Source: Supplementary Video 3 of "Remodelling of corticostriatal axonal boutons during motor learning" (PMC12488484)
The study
The authors use two-photon microscopy through a chronic window over the dorsolateral striatum to image axons from the primary motor cortex in awake, head-fixed adult mice performing a cued lever-pushing task for water. They follow boutons (swellings along the axon) over training.

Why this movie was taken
It is an example of calcium signals recorded from several boutons and the shaft of the same axon. Axons are sparsely labelled by virus with a calcium indicator (GCaMP6s in the main experiments; brighter when calcium rises). Top: fixed averaged image showing axon shape, boutons numbered 1-6, scale bar 5 µm. Middle: calcium imaging video of the same field, in grey. Bottom: z-scored traces for boutons 1-6 and the axon shaft, drawn over time; vertical bar 5 SD, time axis in seconds. Imaging was at about 15 Hz. Training day and lever or reward timing are not given for this movie.

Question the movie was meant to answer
When does calcium change in each bouton and in the shaft, and how do these signals compare along one axon?

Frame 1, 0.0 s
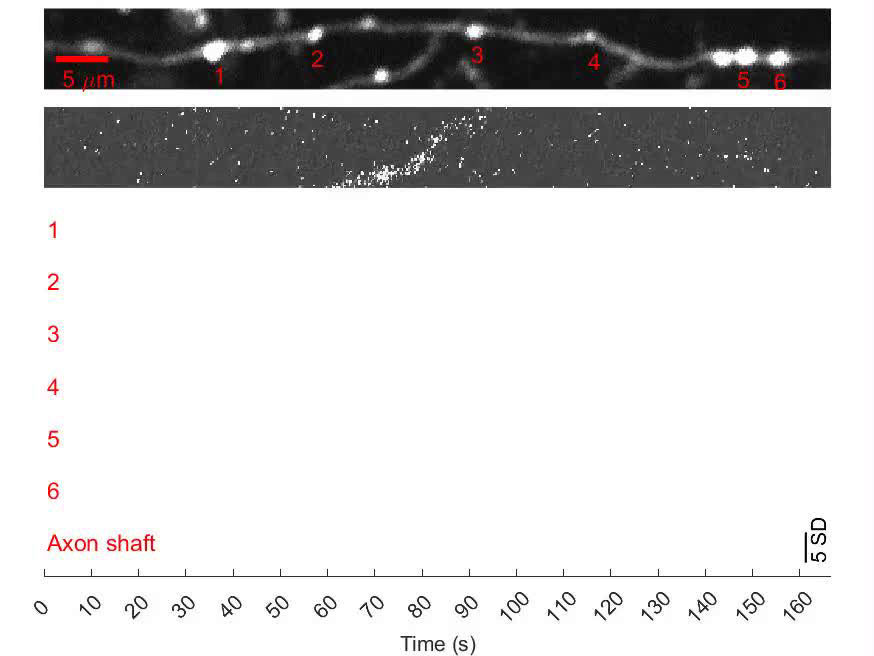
The system is a stretch of axon, roughly 75 µm long, sent by a motor cortex neuron into the dorsolateral striatum, where such axons release glutamate mainly onto spiny projection neurons. The numbered swellings are boutons, presumed presynaptic sites holding vesicles and calcium channels, joined by thin shaft. Normally an action potential travels this distance in well under a millisecond, opens calcium channels and triggers release. GCaMP6s reports that calcium entry far more slowly, over hundreds of milliseconds to seconds, so 15 Hz imaging catches activity but not spike propagation. The experiment asks whether boutons 1-6 and the shaft rise together, as a shared spike predicts, or differ because local channels, buffering or modulation set each bouton's calcium.

At this moment the numbered axon looks quiet: its boutons and shaft barely exceed the scattered noise, apart from a few bright pixels near bouton 5, and no trace has been drawn yet. A different process is active, with raised calcium along a curved fibre, including its own unnumbered bouton, that crosses between boutons 2 and 3. The signal seems to continue past the numbered axon without spreading along it, so this is probably a separate axon passing by, rather than a branch, which a spike would normally share.

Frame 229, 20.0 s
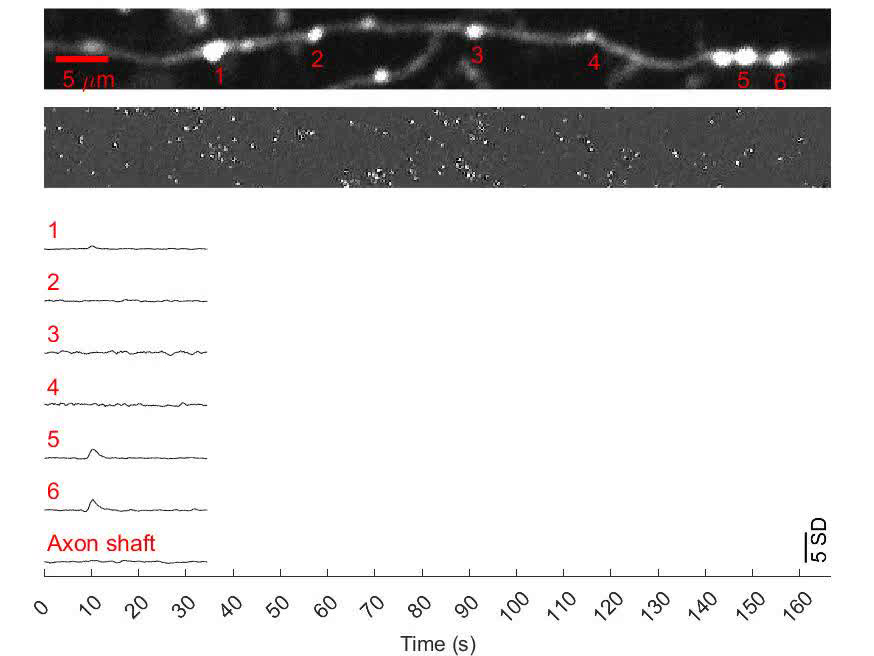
The crossing fibre dominates this interval (the trace axis has reached about 34 s, so I use that clock). Its calcium is near maximum from about 3 to 7 s, dips near 8-9 s, climbs back from about 10 to 16 s and fades by about 28 s, probably two long spike trains in succession. The calcium runs straight across the numbered axon, between boutons 2 and 3, and out the other side while the axon stays dark on both sides of the crossing. That geometry strongly favours a separate axon.

The numbered axon produced one brief, uneven event near 10 s. Boutons 5 and 6 rose together by about 1.6 SD and recovered within a few seconds, bouton 1, over 50 µm away, rose by about 0.4 SD, and boutons 2-4 and the shaft stayed near baseline. The shared timing at both ends suggests a spike or short burst travelled the whole stretch. The intervening boutons probably admitted too little calcium to detect; single-spike calcium can differ more than tenfold between boutons of one neuron [PMC6664352]. Z-scoring scales each site to its own variability, so heights are not absolute calcium.

The fibre's second rise began at about the same time, which may reflect shared cortical drive, but it outlasted the numbered boutons by over 10 s.

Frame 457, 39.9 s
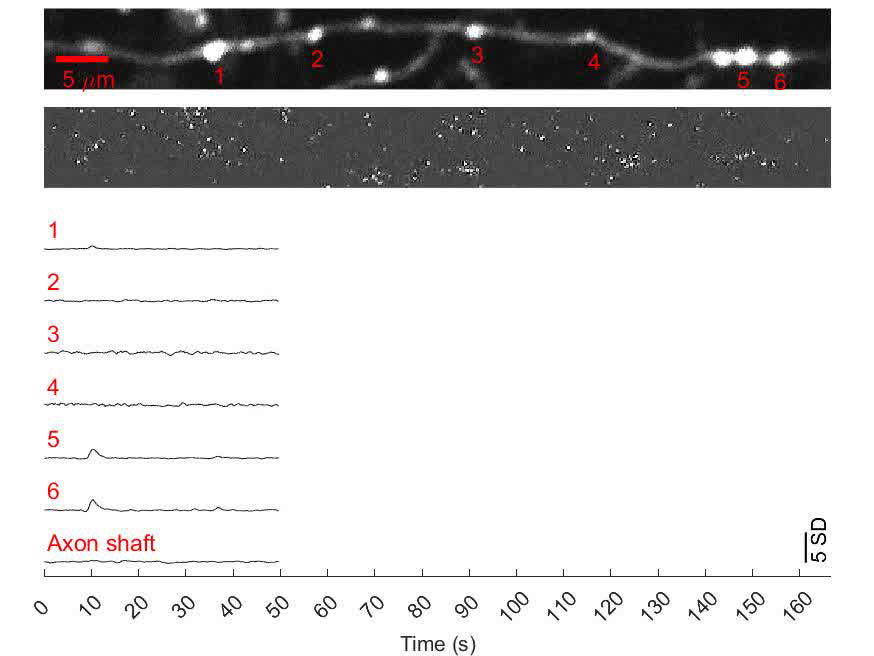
The numbered axon stays nearly silent from about 34 to 50 s on the trace clock, apart from one faint event near 37 s. Boutons 5 and 6 again rise together, but by only about 0.3-0.4 SD, well below their response at 10 s, and recover within a few seconds. Boutons 2-4 show slight bumps no larger than their usual fluctuation; bouton 1 and the shaft show no clear response. The repeated pairing of these neighbours fits a shared input, probably fewer spikes than at 10 s, although the baseline flicker leaves that tentative.

The crossing fibre and its bouton brighten clearly at about the same time, 36-37 s, at about a quarter of their early strength, then fade by about 42 s. This second coincidence, after the one near 10 s, probably reflects cortical activity that recruits both cells, or chance. It does not make the fibre a branch, because its course through and beyond the numbered axon is that of two fibres crossing. Whether the two axons receive common drive cannot be told from these signals alone.

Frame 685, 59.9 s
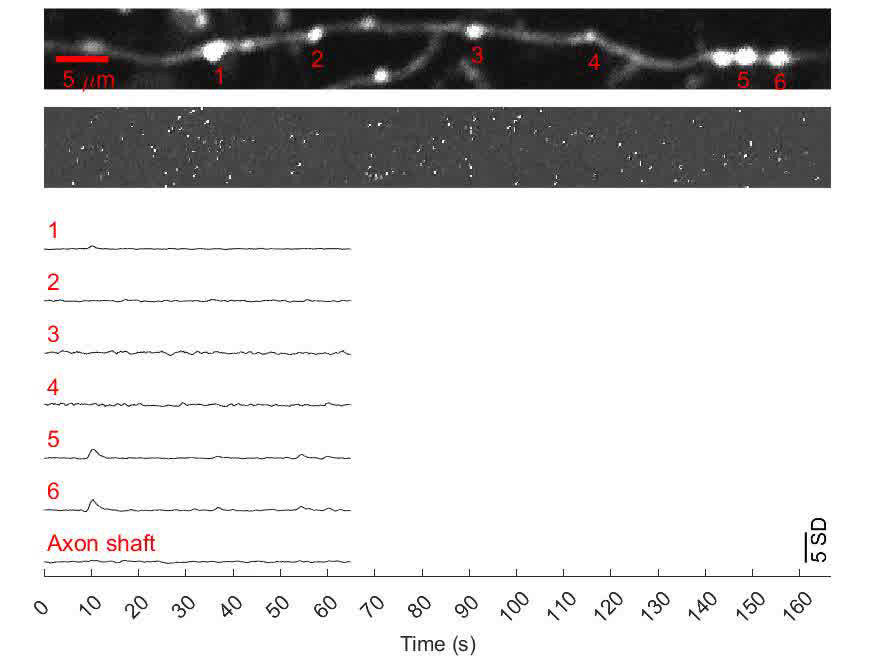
Boutons 5 and 6 show two more joint calcium events: a rise of about 0.6 SD near 54 s on the trace clock, and a smaller one of roughly 0.3 SD near 60 s that starts soon after the first has decayed. Their timing has now matched in all four events, which strengthens the case for a shared spike input. The varying size probably reflects how many spikes arrive.

Bouton 1 and the shaft stay flat. Small bumps at bouton 2 (about 56 s) and bouton 4 (about 60 s) barely exceed their usual flicker; if the latter is real, bouton 4 may occasionally join. Weaker events therefore seem confined to the 5-6 pair, either because spikes evoke too little calcium to detect elsewhere or because activity fails to invade every site.

The crossing fibre shows no clear response to the event at 54 s. Its bouton brightens briefly near 59-61 s while the thin fibre hardly changes, then returns to rest by about 62 s. The larger event thus passed without it, so the two axons are at most loosely coupled, as expected of separate neurons that sometimes share cortical drive.

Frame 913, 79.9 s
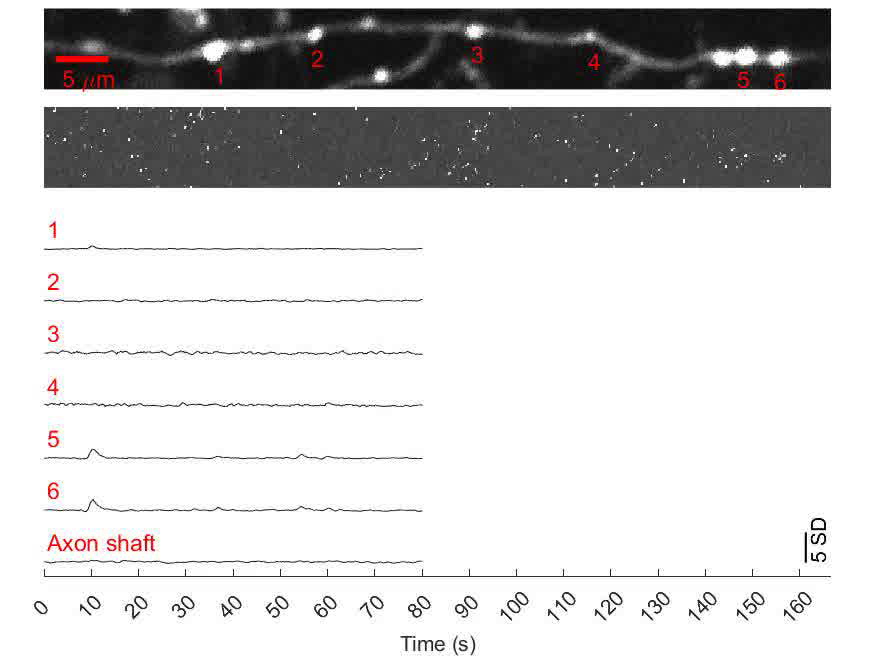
The numbered axon is silent from about 65 to 80 s on the trace clock. Boutons 5 and 6 have recovered from their 60 s event and stay flat, bouton 1 and the shaft do not respond, and bouton 3 shows only its usual flicker.

The crossing fibre, by contrast, becomes active again: calcium rises in its unnumbered bouton and along the thin fibre near 71 s and is back to rest by about 75 s, probably after a few spikes. This is roughly a tenth of its early response, yet it has no counterpart anywhere on the numbered axon, not even at boutons 5 and 6, which have caught the weakest events so far. Activity in one without the other supports two separate axons. Their earlier overlaps near 10 and 37 s would then reflect common cortical drive or chance.

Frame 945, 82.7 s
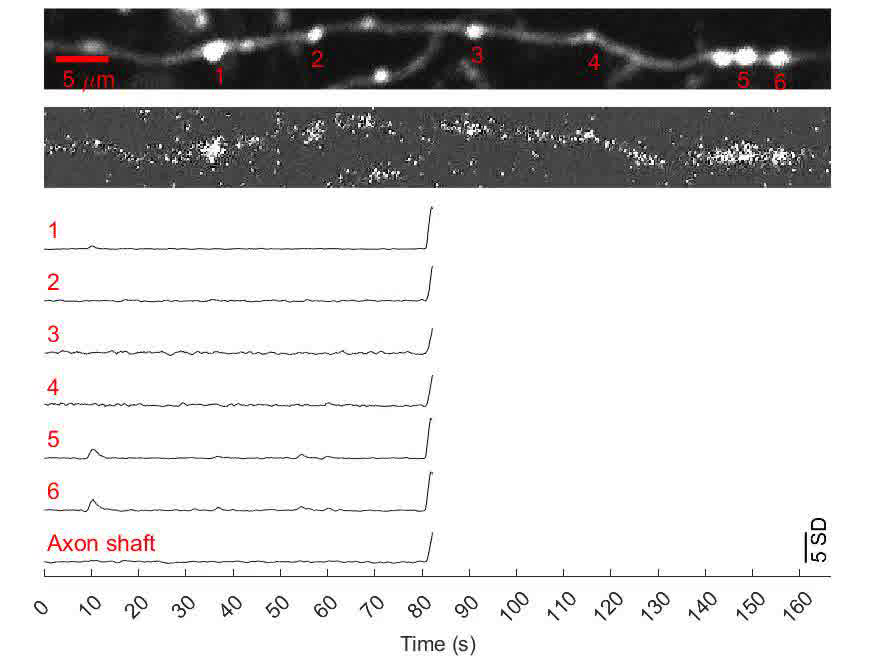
The whole numbered axon is now recruited, most likely by a sustained burst of action potentials rather than the few spikes that probably drove earlier events. On the trace clock, boutons 5 and 6 begin to rise just before 81 s, bouton 1 follows about 0.2 s later, and boutons 2-4 and the shaft about 0.4 s later, reaching half their height some 0.7 s behind the pair. By about 82 s boutons 1, 5 and 6 reach roughly 6-6.7 SD and level off, while the others, at about 4-5.5 SD, are still rising.

This order is too slow for spike conduction, and the early sites lie at opposite ends. More likely, boutons 1, 5 and 6 gain detectable calcium with fewer spikes, whereas the other sites need more to accumulate. Calcium along most of the shaft suggests local entry, perhaps with some diffusion from boutons.

Boutons 2-4 can clearly respond, so their earlier silence need not mean failed invasion or inhibition. The crossing fibre's bouton and the fibre beside it brighten modestly at the same time, far below their early activity, so the burst probably coincides with wider cortical activity that recruits that axon too.

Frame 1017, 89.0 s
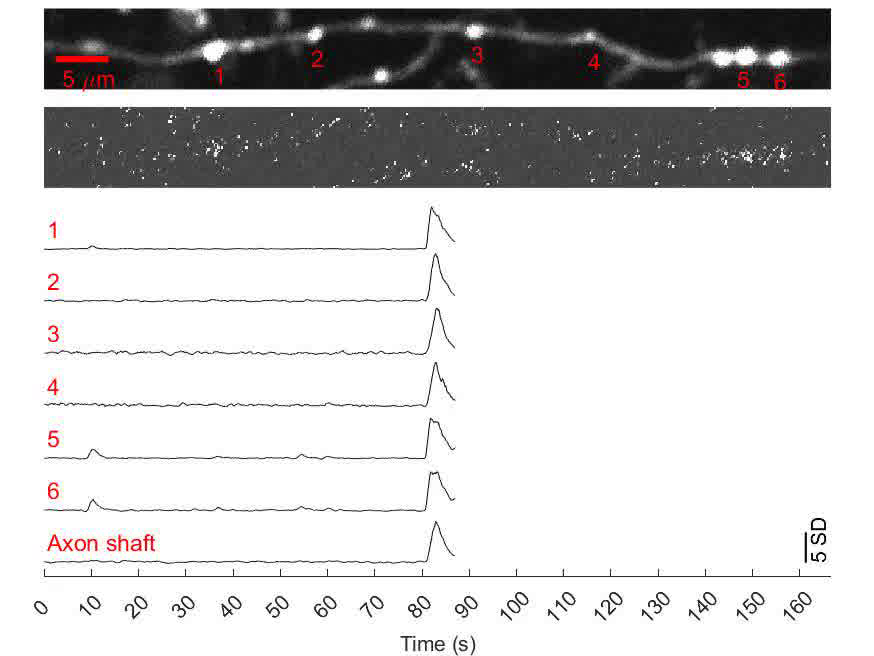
The burst appears to be ending, and the whole axon is now clearing calcium. On the trace clock, bouton 1 and the boutons 5-6 pair top out near 82 s, whereas boutons 2-4 and the shaft peak near 83 s, then all fall to about 1-2 SD by 87 s. The decline probably combines calcium pumping and exchange with slow GCaMP6s unbinding.

Peaks are similar, about 6-7.7 SD, but z-scoring hides absolute calcium. Boutons 5 and 6 stay near their maximum for over a second, which may mean near-saturated indicator. Bouton 1 falls while others still rise, so its calcium entry may weaken as firing continues, through channel inactivation or presynaptic inhibition. The shaft fades into noise before boutons 1, 5 and 6. Just before 87 s boutons 5 and 6 turn upward together by about 0.3 SD while the other sites keep falling, probably the start of a new response to a few more spikes.

The crossing fibre is back near rest by about 84 s, when the numbered axon is still above 4 SD. That difference in recovery fits a separate axon that fired fewer spikes.

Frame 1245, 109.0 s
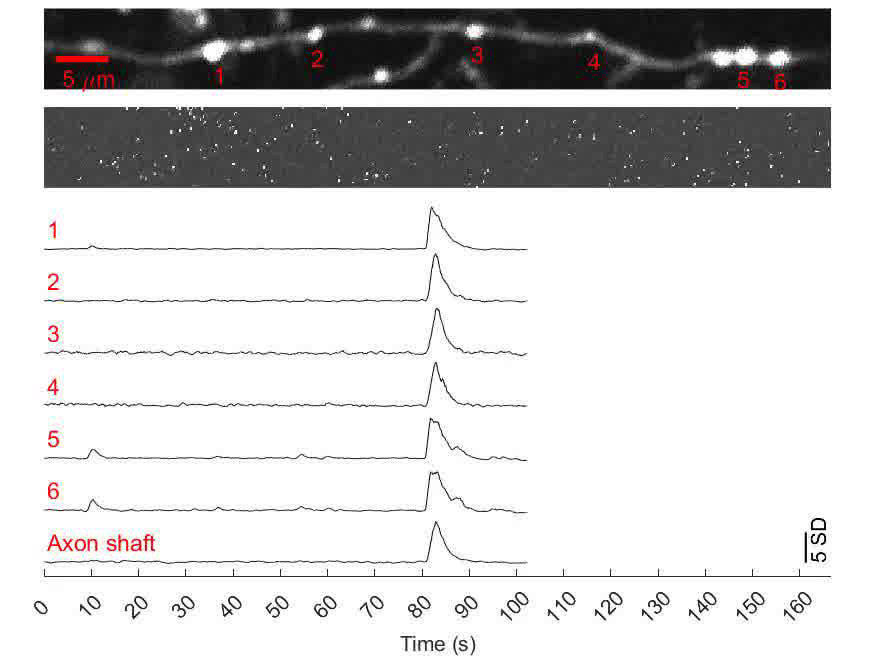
The axon has finished clearing the burst, but boutons 5 and 6 probably received a few more spikes on the way down. Their joint upturn carries on to about 2 SD near 87-88 s on the trace clock, while calcium is still elevated, and recovers by about 92 s. Boutons 2 and 3 show only slight shoulders at about the same time, while bouton 1 and the shaft decay smoothly.

The 5-6 pair thus responds selectively again just after the whole axon was recruited, which fits greater sensitivity to small spike numbers better than lasting conduction failure, although local presynaptic modulation remains possible. Indicator still partly calcium-bound may also have made these extra spikes easier to detect.

From about 94 to 99 s the pair shows faint joint bumps of roughly 0.3-0.4 SD while the other sites stay near baseline. By 102 s the numbered axon is quiet, with no sustained calcium left by the burst.

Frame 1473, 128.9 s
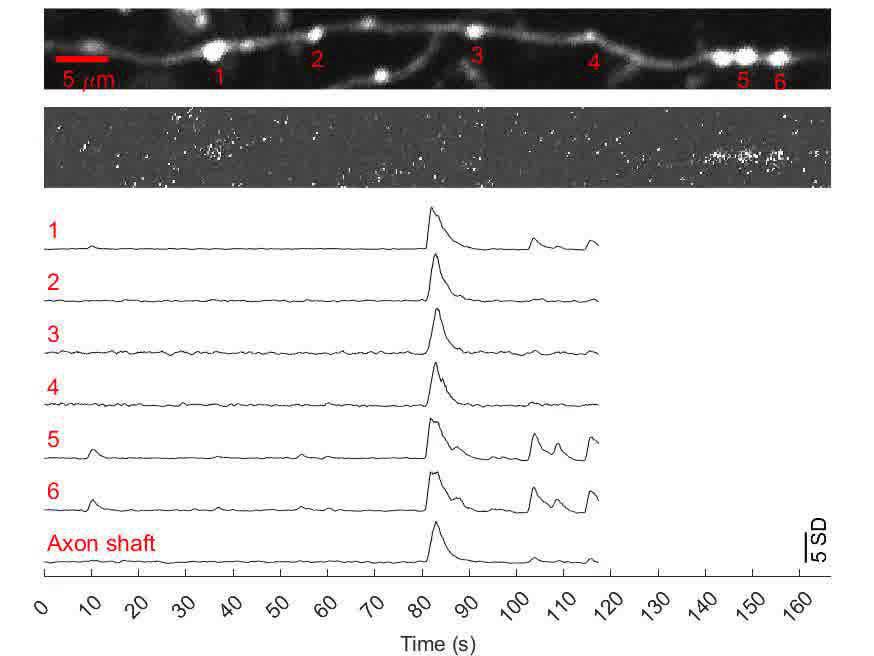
The axon has entered a more active phase, with three separate calcium events in about 13 s, probably short spike bursts. On the trace clock, boutons 5 and 6 rise to about 4 SD near 104 s, 2-2.5 SD near 109 s before fully recovering, and 3.4 SD near 116 s. The unnumbered swelling beside bouton 5 brightens with them each time, so the pair belongs to a responsive cluster of three. Bouton 1 joins each time, at roughly 1.8, 0.4 and 1.3 SD. The shaft rises by about 0.5-0.7 SD in the larger two, whereas boutons 2-4 barely exceed their flicker.

These events fill the gap between the weak ones and the burst, supporting graded recruitment by spike number: the 5-6 cluster first, then bouton 1, then the rest. Bouton 1 gains disproportionately in larger events, as cooperative calcium binding by GCaMP6s could produce. Its repeated timing match suggests the spikes cross the whole stretch, although local differences in calcium entry remain likely.

The crossing fibre shows no clear response to the events near 104 and 109 s, again favouring a separate axon. Its bouton brightens modestly near 116 s, with little change in the fibre itself, perhaps through shared drive.

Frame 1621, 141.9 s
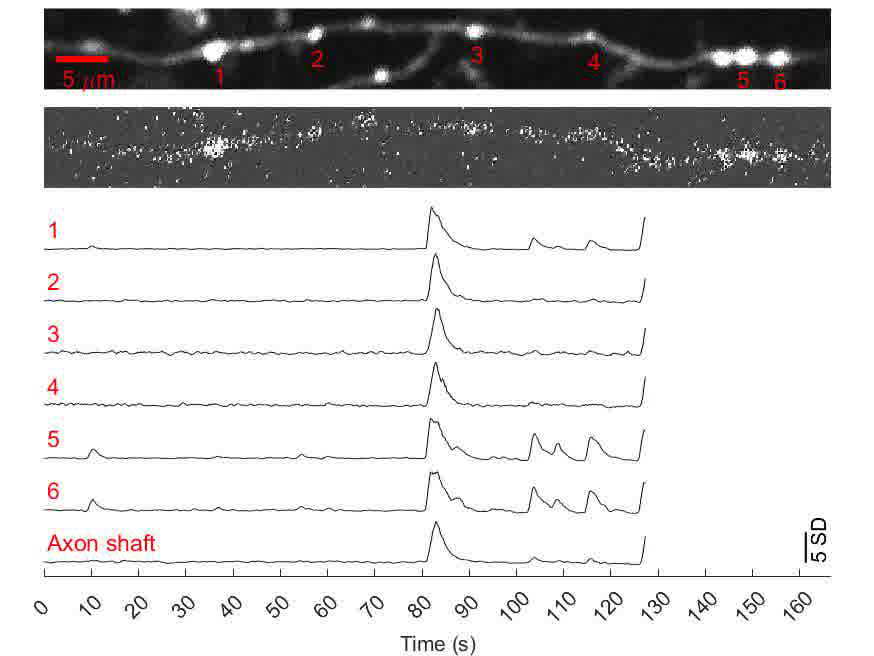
The numbered axon is recruited along its whole length for a second time, most likely by another dense burst of spikes. Boutons 5, 6 and 1 had largely cleared the previous event by about 121 s on the trace clock, and the axon then stayed quiet until about 126 s. Boutons 5 and 6 start to rise near 126.1 s, bouton 1 about 0.2 s later, and boutons 2-4 and the shaft about 0.4 s after the pair. Just after 127 s bouton 1 has climbed to about 5 SD and boutons 5 and 6 to about 4.6 SD, where the pair is already levelling off, while boutons 2-4, at about 3-4.5 SD, and the shaft are still rising.

The order and delays repeat those of the burst at 81 s, although smaller events came in between. This supports graded recruitment: boutons 1, 5 and 6 give detectable calcium after the first few spikes, and the other sites need more to accumulate. Near 104 s, boutons 5 and 6 reached 4 SD while boutons 2-4 stayed almost flat, so spike rate, supralinear indicator response or local presynaptic modulation may also shape the balance.

The crossing fibre and its bouton show no response, further evidence for a separate axon. Their silence also argues against a general focus shift causing the brightening.

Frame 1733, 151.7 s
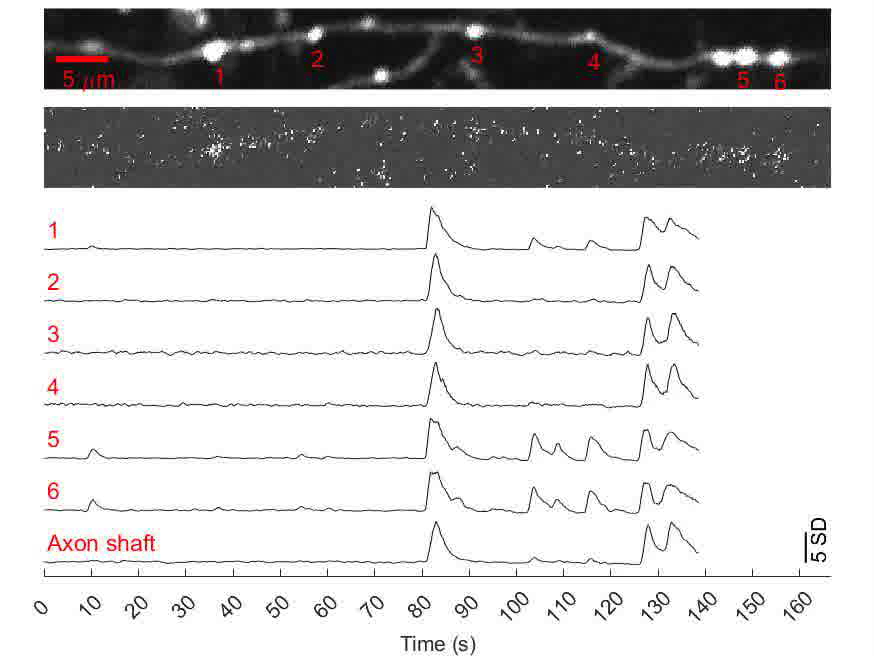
The axon fires what are probably two dense spike bursts in quick succession, recruiting its whole length twice. On the trace clock, all sites peak near 127-128 s, fall, peak again near 133 s before clearing fully, and are down to about 1-2 SD by 138 s. Between peaks, bouton 1 keeps about 3 SD while boutons 5 and 6 drop to near 1.1 SD, so clearance or residual firing affects sites differently.

Boutons 5 and 6 turn upward near 130 s, before the other sites, and climb slowly; the rest rise steeply from about 131.5 s. Their lead is now about a second, longer than in the two earlier bursts, which fits firing that starts sparsely and accelerates.

Boutons 5 and 6 plateau at only about 4.3-4.8 SD, against 6.2-6.6 SD at 82 s, so that earlier plateau shape need not mean saturation. Bouton 4 and the shaft nearly regain their earlier peaks, which suggests local calcium entry also varies, perhaps through presynaptic modulation.

The crossing fibre shows no clear response to either burst, again favouring a separate axon.

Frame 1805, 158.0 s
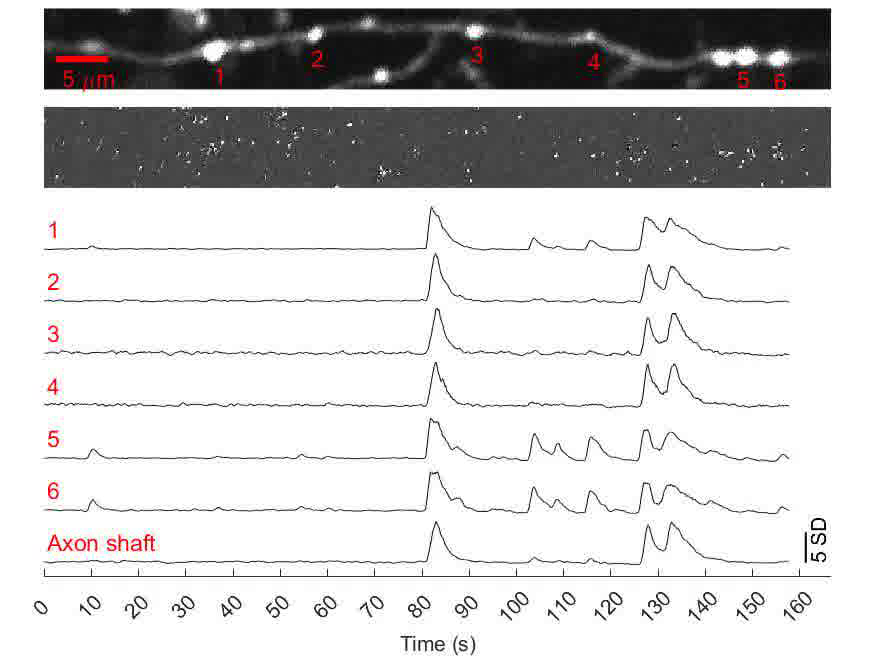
The axon clears its double burst, and a few more spikes probably arrive on the way down. On the trace clock, boutons 5 and 6 rise slightly together near 141 s, to about 1.2-1.5 SD, while the other sites keep falling or briefly level off. This repeats the selective 5-6 response seen after the first burst near 88 s, so it looks like a stable property of this pair: probably stronger or more detectable calcium entry per spike. Boutons 1-4 and the shaft are near baseline by about 145 s, and the 5-6 pair by about 147 s.

A small event follows near 156 s. Boutons 5 and 6 rise by about 1.1 SD from a trace baseline that has drifted about 0.5 SD below its early level, bouton 1 by about 0.4 SD, and boutons 2-4 and the shaft show nothing clear. It is nearly twice the size of the 54 s event, in which bouton 1 stayed flat, and closer to the 10 s event, in which bouton 1 joined by a similar amount. Bouton 1 therefore still seems to enter once activity passes a certain strength, with no need to suppose that its responsiveness changed. Its joining again supports spikes crossing the whole stretch. The crossing fibre shows no clear, sustained response.

